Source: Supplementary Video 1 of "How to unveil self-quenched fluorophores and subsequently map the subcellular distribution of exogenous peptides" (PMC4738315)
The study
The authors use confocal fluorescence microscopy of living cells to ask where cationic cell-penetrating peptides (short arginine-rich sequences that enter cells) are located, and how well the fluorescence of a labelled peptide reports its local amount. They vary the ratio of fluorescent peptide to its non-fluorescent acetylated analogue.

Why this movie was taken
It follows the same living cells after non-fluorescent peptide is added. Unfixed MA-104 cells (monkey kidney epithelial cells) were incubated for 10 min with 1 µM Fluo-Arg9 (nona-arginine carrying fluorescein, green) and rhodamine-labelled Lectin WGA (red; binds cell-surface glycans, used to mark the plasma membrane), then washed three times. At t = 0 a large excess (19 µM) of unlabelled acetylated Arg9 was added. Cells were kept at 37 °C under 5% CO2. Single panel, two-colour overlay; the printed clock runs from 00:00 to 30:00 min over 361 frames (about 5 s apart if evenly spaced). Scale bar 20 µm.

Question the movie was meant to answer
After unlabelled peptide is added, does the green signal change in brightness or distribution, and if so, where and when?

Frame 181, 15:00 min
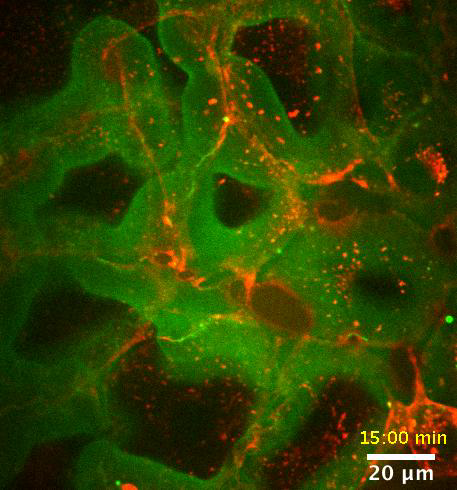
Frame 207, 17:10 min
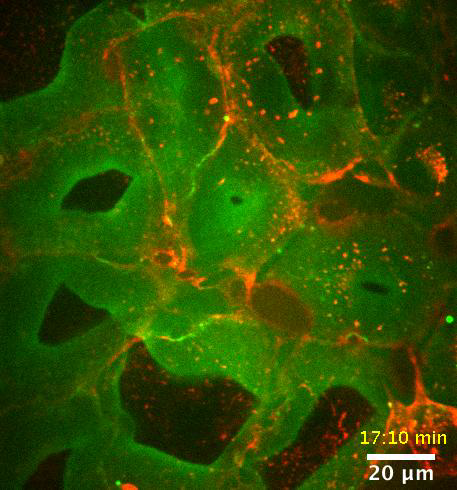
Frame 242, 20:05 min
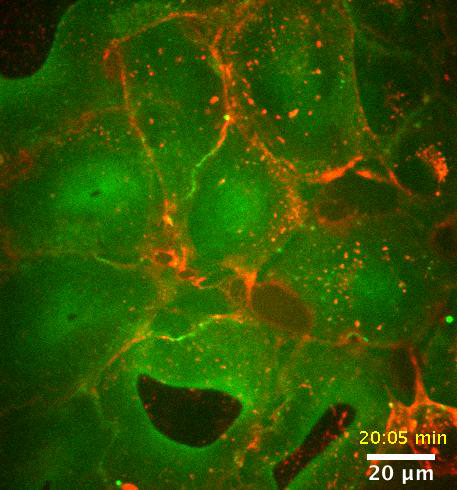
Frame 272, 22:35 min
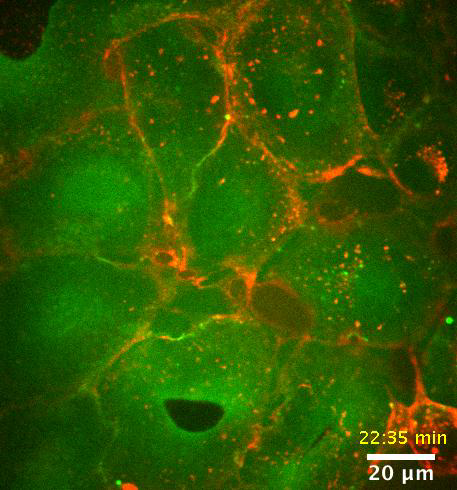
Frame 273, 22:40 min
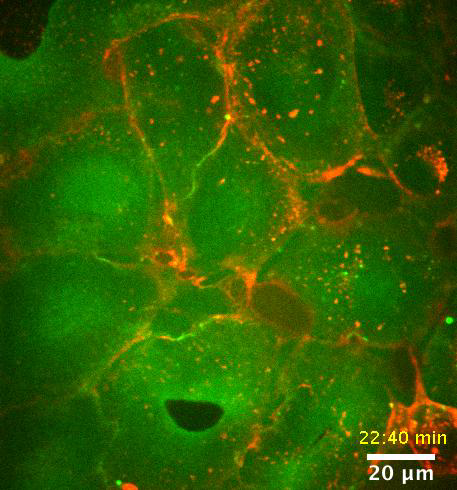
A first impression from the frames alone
Filling of nearly label-free patches needs moving label, or a hidden fully quenched pool. Patches almost without Fluo-Arg9 signal for the first 12 min become about as bright as their surroundings, yet only unlabelled peptide was added. Dequenching alone brightens label that is already there. So either labelled peptide moves laterally into the patches, the patches held densely packed and nearly fully quenched label, or the surface moved relative to the optical section. Each alternative would change how the authors' dequenching caption applies to these areas.

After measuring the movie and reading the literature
Glowing peptide front closes dark patches beneath cells
In one movie, about 11 minutes in, a sharp bright front of fluorescent peptide starts at a few spots in the cell layer and closes seven of seven dark patches measured, in a pattern suggesting, without proving, that the label itself moves and is not only brightened in place.

Said first: this is one movie of one field, and the tests that would settle the mechanism (axial stack, lifetime, bleaching, no-competitor control) cannot be run here. One test I could run, conservation of label, came out against simple redistribution.

The observation holds. About a fifth of the field is near display zero at the start, and 7 of 7 patches measured fill. The display clips these pixels, so they may hold some label.

The filling has a form that the still frames hid. Little changes until about 11 minutes, when most of the field starts to brighten within about 40 seconds. Sharp green fronts then grow from a few openings and junction sites, cross cell borders as rounded lobes, merge, and close on the patches. They move at 1.3-3.2 um/min, nearly constant on 4 of 5 lines. The lectin channel shows no matching edge and no focus jump at onset, so a sliding optical section is unlikely.

Is label moving, or only lighting up? For movement: where the front arrives early, label was already plentiful at time zero (block Spearman -0.74), so the patches look like ground the label had not reached. On four lines running into closing patches the level behind the front rises relative to distant haze (1.07-1.23); on the one that does not close it falls (0.89). After closure the centre fades more than its surroundings in 7 of 7 patches, beyond 95% of control spots in 5 of 7. Against: background-corrected green over the field rises about 1.55-fold, so brightness per label, or supply, must also change. After closure most patches lose signal at all radii relative to control haze, and E and G are within the control range. Loss to the medium or changing quenching could contribute.

My reading, about 60%, is that both peptides enter beneath the cells by the same few openings, and the incoming competitor frees bound label and drives it inward, with dequenching adding to the signal. The front is seen; the basal side, the binding partner and the displacement are untested. A hidden quenched pool remains possible at about 25%.

The source paper describes this movie only as recovery of membrane fluorescence. None of its six main figures plots it. The nearest paper opened, PMC3398970, shows single heparan-sulfate-bound ligands travelling, and competition by unlabelled ligand; what remains new is a collective front after later addition of competitor. For this movie, brightening should not be read as dequenching alone.

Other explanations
1) HIDDEN QUENCHED POOL in the patches, lit as competitor arrives (about 25%, alone or becoming mobile once diluted). For: Fig. 1a shows Fluo-Arg9 nearly dark at an intermediate vesicle level; net signal rises, as dequenching predicts; E and G do not flatten beyond controls; fading after closure could be loss to the medium. Against: label would need to be densest where access is latest, while initial visible label follows access order; unequal fading in 5 of 7 patches is not expected of an immobile pool fading uniformly. Brightness alone cannot exclude it, because fully quenched label is invisible.
2) MOVING OPTICAL SECTION or changing cell height (about 5%). For: dark cell centres can come from membrane lifted over the nucleus (PMC4821244); red detail drifts about 9 px and decorrelates over the movie. Against: red is steady across the onset (about 0.994 frame to frame), with no moving contour; fronts cross borders.
3) UPTAKE into cytosol or leak (about 7%). For: Fig. 2a and Supplementary Fig. 6 show cytosolic label, though at 20 uM. Against: continuous arcs cross cell borders. Damage was not measured.
4) BLEACHING or display (about 3%). Field mean falls 97 to 85 after frame 301, which affects D and E; it cannot make a moving edge or centre-weighted loss unless bleaching is non-uniform.

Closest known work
Nearest known, opened by passages: PMC3398970. FGF2-gold moves from one heparan sulfate site to another in pericellular matrix, and excess unlabelled FGF2 strongly reduces labelling. Same: a reversible glycan-binding ligand that travels, with unlabelled competition. Left as new: a competitor added afterwards, and a collective front crossing cells and closing unlabelled areas.
PMC4738315 (source, opened): same movie, read as dequenching.
PMC4821244 (opened by passages): FRAP of Halo-FGFs, co-added competitor, dark cell centres explained by membrane height; no front in passages read.
PMC5107916 (opened by passages): CPP quantification and quenching; no spatial front in passages read.
PMC5490399 (abstract only): octaarginine and glycosaminoglycans by in-cell NMR.
PMC5709510 (abstract only): junctions mask basolateral receptors.
Ten searches found no such front; they cover only titles and abstracts of open papers.

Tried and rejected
AGAINST my reading: net green rises about 1.55-fold, so label is not simply redistributed. Most patches lose signal relative to controls at all radii over 50 frames, so flattening is not shown to be pure lateral spreading. E and G flatten within the control range and their centres first brighten. C only equals the most extreme control. B's outer rings fall in raw values. B barely broadens in Gaussian fits, and A and D fits hit bounds, so no diffusion coefficient. Rim overshoot over all patch pixels is 0.92 at the median, so a bright rim is not general. Front speed is nearly constant, not square-root.
Also dropped: half-peak area (unstable); automatic hole areas after closure. CORRECTED from my first report: I had treated the line rising into D from below as not converging; it also runs into a closing patch, and I had tested flattening in only 3 patches with 3 controls. Distance to WGA junctions predicts initial darkness less well (AUC 0.74) than arrival time (0.89).

